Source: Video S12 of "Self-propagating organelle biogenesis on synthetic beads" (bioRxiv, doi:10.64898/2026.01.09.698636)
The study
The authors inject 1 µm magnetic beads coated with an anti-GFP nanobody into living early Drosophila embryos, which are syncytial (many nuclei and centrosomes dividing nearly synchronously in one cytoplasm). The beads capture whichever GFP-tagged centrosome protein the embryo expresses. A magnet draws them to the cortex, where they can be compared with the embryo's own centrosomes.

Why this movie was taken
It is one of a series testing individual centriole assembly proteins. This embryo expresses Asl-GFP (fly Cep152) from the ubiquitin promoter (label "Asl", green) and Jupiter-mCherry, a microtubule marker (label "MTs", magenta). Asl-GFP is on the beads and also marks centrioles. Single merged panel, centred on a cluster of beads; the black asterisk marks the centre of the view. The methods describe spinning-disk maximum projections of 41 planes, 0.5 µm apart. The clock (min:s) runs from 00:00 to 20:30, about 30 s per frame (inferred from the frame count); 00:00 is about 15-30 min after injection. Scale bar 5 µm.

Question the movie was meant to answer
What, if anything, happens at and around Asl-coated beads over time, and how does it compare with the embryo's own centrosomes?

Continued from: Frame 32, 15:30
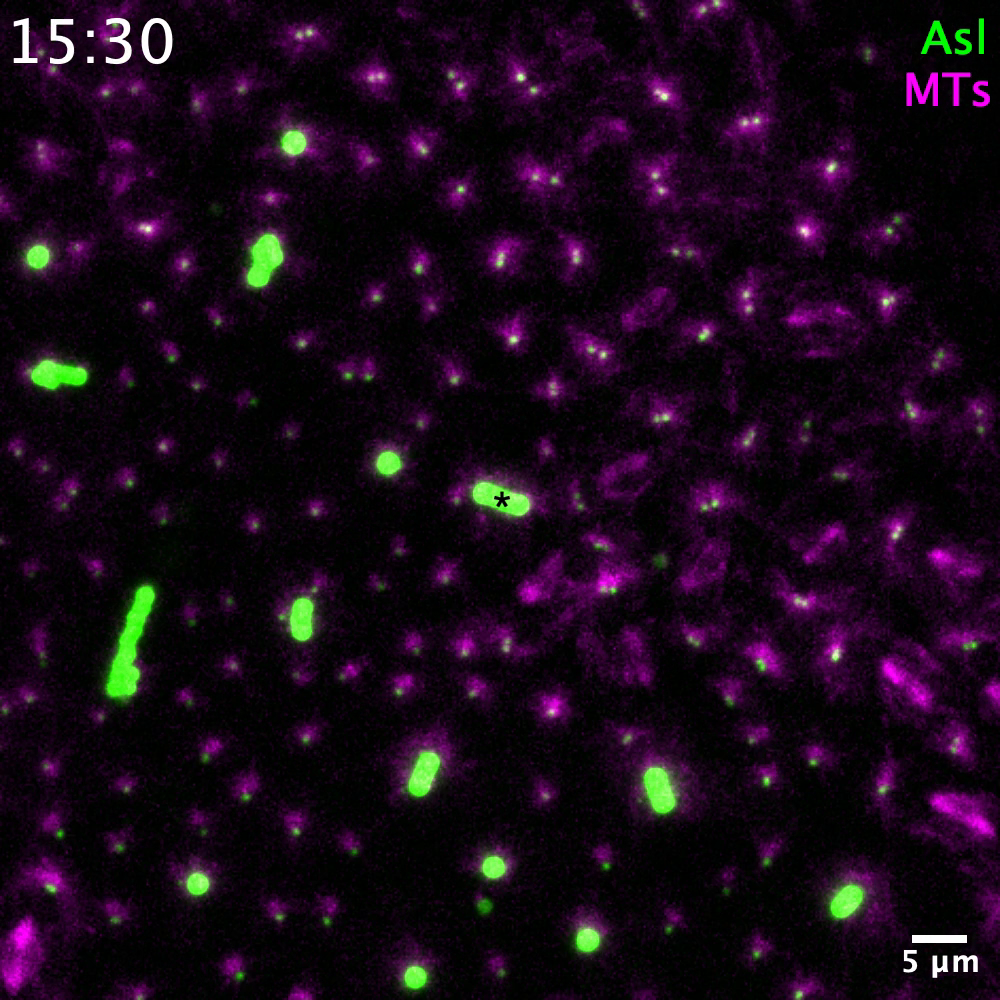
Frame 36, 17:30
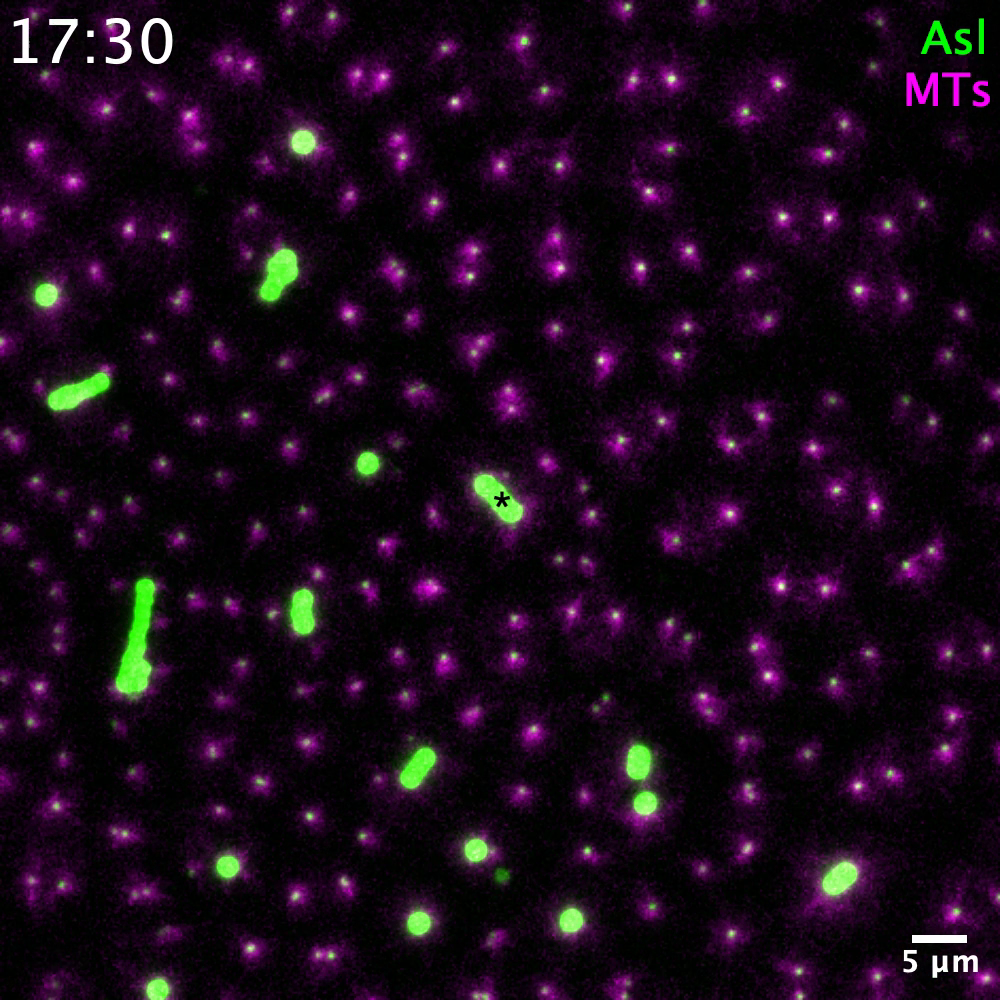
The embryo enters the next interphase, and centrosome separation now outlasts the spindles. The leading central spindles are gone by 16:00 and the last lagging remnant by 16:30, while Asl pairs widen steadily from about 1-1.5 to 3-5 µm. Microtubules line dark spaces between several pairs, probably new nuclei. Many free asters now also show two Asl points, usually closer together, so disengagement again proceeds without an obvious nucleus.

The points held through mitosis keep parting from beads. The one at the second end of the central chain goes from about 1.6 to 4.4 µm, and the flank and upper points of the nearby short chain now both stand about 1.8 µm out, each with its own microtubules. As these leave, two fresh Asl points appear on the central chain by 17:30, within 1 µm of its surface and away from the old sites. One bead chain thus begins another round of focus formation after releasing the last, as a mother centriole does.

One bead also splits off its chain between 16:30 and 17:00, with a microtubule tuft on its far side, suggesting that aster forces may move beads, though magnetic rearrangement is possible. Several halos fade, whereas the chain farthest from the longest one keeps a broad array.

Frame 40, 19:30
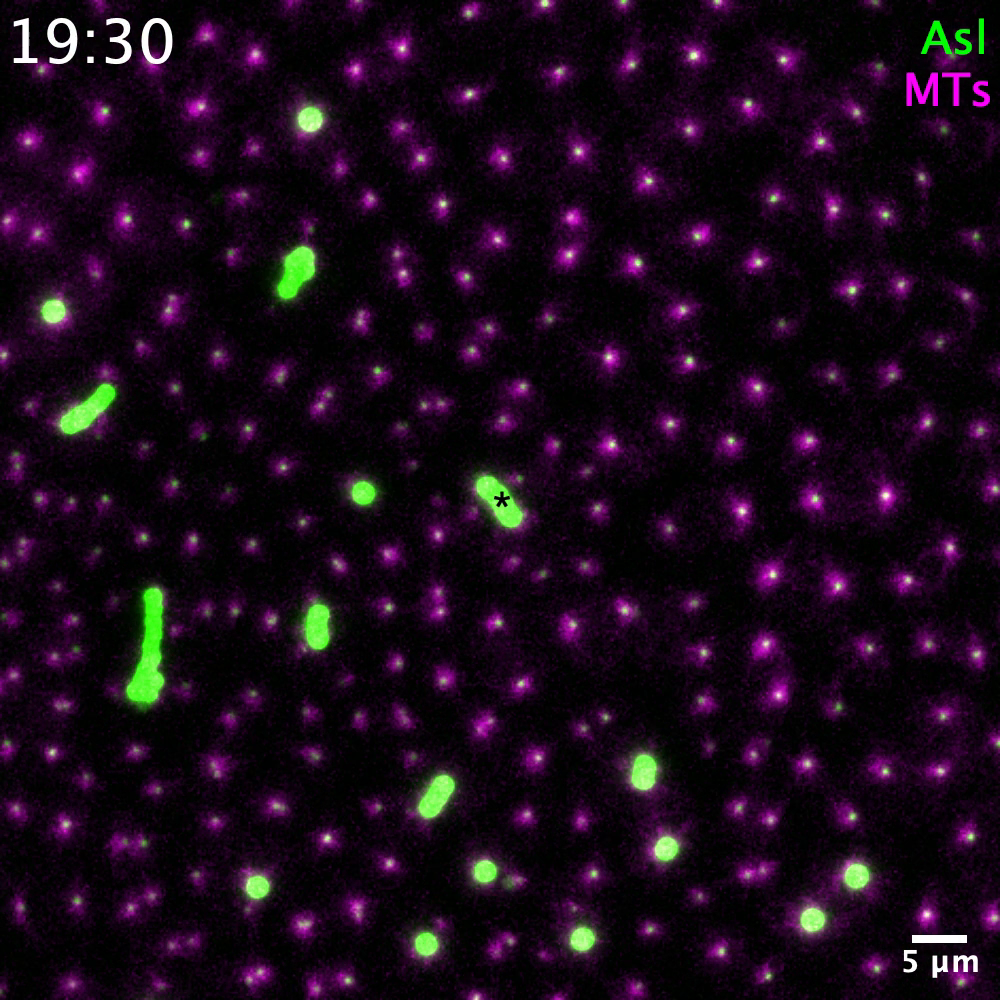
The embryo remains in interphase, and its beads form new foci while some beads separate. Many nuclear Asl pairs widen from about 4 to 6-7 µm, flanking probable nuclei with no clear Jupiter haze yet.

The central chain's fresh Asl points grow outward: the lower one goes from about 0.5 to 3 µm, the upper from 0.9 to 1.5 µm, and a third appears on the opposite flank by 18:30-19:00. The nearby short chain shows a new point at its lower end by 19:00, while its earlier flank and upper points move on, from about 1.8 to 3-4 µm. Both chains have therefore begun a second round of focus formation. The longest chain stays mostly bare, so Asl coating alone does not predict activity.

The two-bead cluster that kept a broad array comes apart within 30 s, and its beads move steadily to nearly 6 µm apart, each retaining a microtubule halo. The bead released earlier also recedes, from about 4 to 7 µm from its chain. These separations proceed at roughly 2 µm per minute along different axes, so opposing asters, perhaps pushed by kinesin-5, could drive both. Magnetic repulsion or drift could still contribute.

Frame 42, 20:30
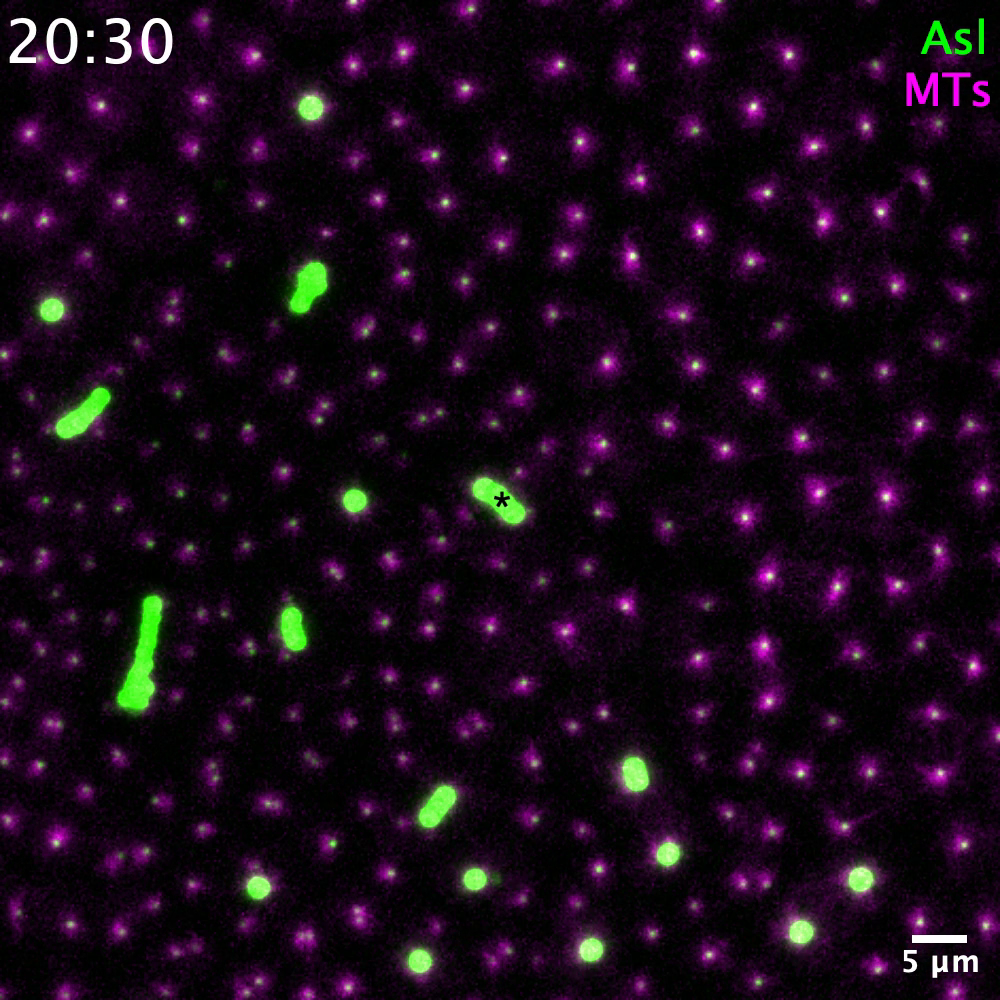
The embryo ends the movie in interphase, probably late and approaching its next mitosis. Nuclear centrosome pairs plateau at about 6-7 µm, and many asters in the bead-rich region shrink around clearer Asl points, as before the last entry; without clear nuclear haze or spindles, mitotic entry is not established. A few free pairs still open, from about 2 to 3-3.5 µm.

Bead-derived foci now behave like centrosomes themselves. The two that left the flank and upper end of the nearby short chain each resolve into two Asl points about 0.7 µm apart by 20:00-20:30. They had carried single or slightly elongated points before, so they may have duplicated. The chain they left bears two new points at its ends, and the central chain still holds fresh ones.

Bead separation is slowing: the former two-bead cluster goes from nearly 6 to about 7 µm and the earlier released bead gains only about 0.5 µm, perhaps as opposing asters weaken.

Over two cycles, Asl points emerged on beads in interphase, stayed through mitosis and left as the embryo's own centrioles disengaged. Asl therefore probably seeds centriole assembly, at only a few sites per bead; centriole identity and Plk4 dependence are untested here.

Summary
The syncytial embryo passes through nearly two division cycles, with Asl marking centrioles and coating the beads. Jupiter fills the nuclei by 01:30, spindles form by 02:30, and they come apart by 05:00. Centrioles then disengage, and centrosome pairs separate around probable new nuclei until about 08:30. The second mitosis starts around 09:30-10:00 and crosses the field as a wave: by 14:30 leading spindles are reduced to midzones while lagging ones remain intact. Asl dots double by 15:30, and pairs plateau 6-7 µm apart by 20:30, before any clear third mitotic entry.

Free asters shrink in mitosis, regrow at exit and often split, but build no spindles, probably for lack of chromatin. Bead microtubule halos broadly follow the same cycle. Asl points emerge on bead surfaces in interphase (08:00-09:30, again from about 17:00), stay within 1-2 µm through mitosis, and move away as centrioles disengage (05:00-07:30, 14:30-17:30). Some released points become pairs by 20:30.

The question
Asl beads repeatedly produce aster-forming, Asl-positive foci in step with the embryo's centrosomes. The best evidence is on the central chain, whose surface is smooth at 07:30, bulges at 08:00 and carries an Asl point at each end by 08:30, with no aster approaching; both points later leave at mitotic exit. This favours assembly on the bead over capture. Unlike nuclear centrosomes, the beads act at a few unequal sites, and none visibly serves as a spindle pole (02:30, 12:30). The longest chain stays mostly bare.

Limits remain: bright bead Asl could hide a captured centriole, and drift adds to some distances. This movie has no control beads, but companion movies supply them. The followed bead coated with Plk4 stays near background for most of Video S1, apart from moments when centrosomes pass. In Video S16, chains coated with wild-type Asl carry Sas-6 foci in every frame, while those coated with Asl lacking its Plk4 interaction carry none yet still organise broad microtubule arrays. Halos therefore need not mean centrioles, whereas discrete foci probably do, and probably depend on Plk4.

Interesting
Bead-side points are Asl-positive while still attached. Normal daughters in these embryos gain Asl only as they leave their mothers after mitosis (PMC4046630), and nuclear centrosomes here show single dots until mitotic exit. The coat may supply Asl early, or these particles may mature differently. I am confident of the observation, not its cause; following Sas-6 or Sas-4 with Asl on one bead would test it.

Released foci seem to split again: two that left one short chain each became a pair about 0.7 µm apart by 20:00-20:30, which could help explain the crowd of free Asl points. I am fairly sure of the pairs, less that they are duplications; a second centriole marker and lineage tracking would decide.

Bead activity does not scale with Asl coat: the longest chain stays mostly bare while single beads form broad asters (05:00). Assembly may be limited to a few sites, perhaps by Plk4 competition. Imaging Plk4 and Spd-2 on beads, and varying Plk4 dose, would test it.

Bead clusters split in interphase (16:30-19:30), roughly when centrosomes separate. Opposing asters may push them, with moderate to low confidence because magnetic forces and drift remain possible. Removing the magnet, inhibiting kinesin-5 or depolymerising microtubules would discriminate.

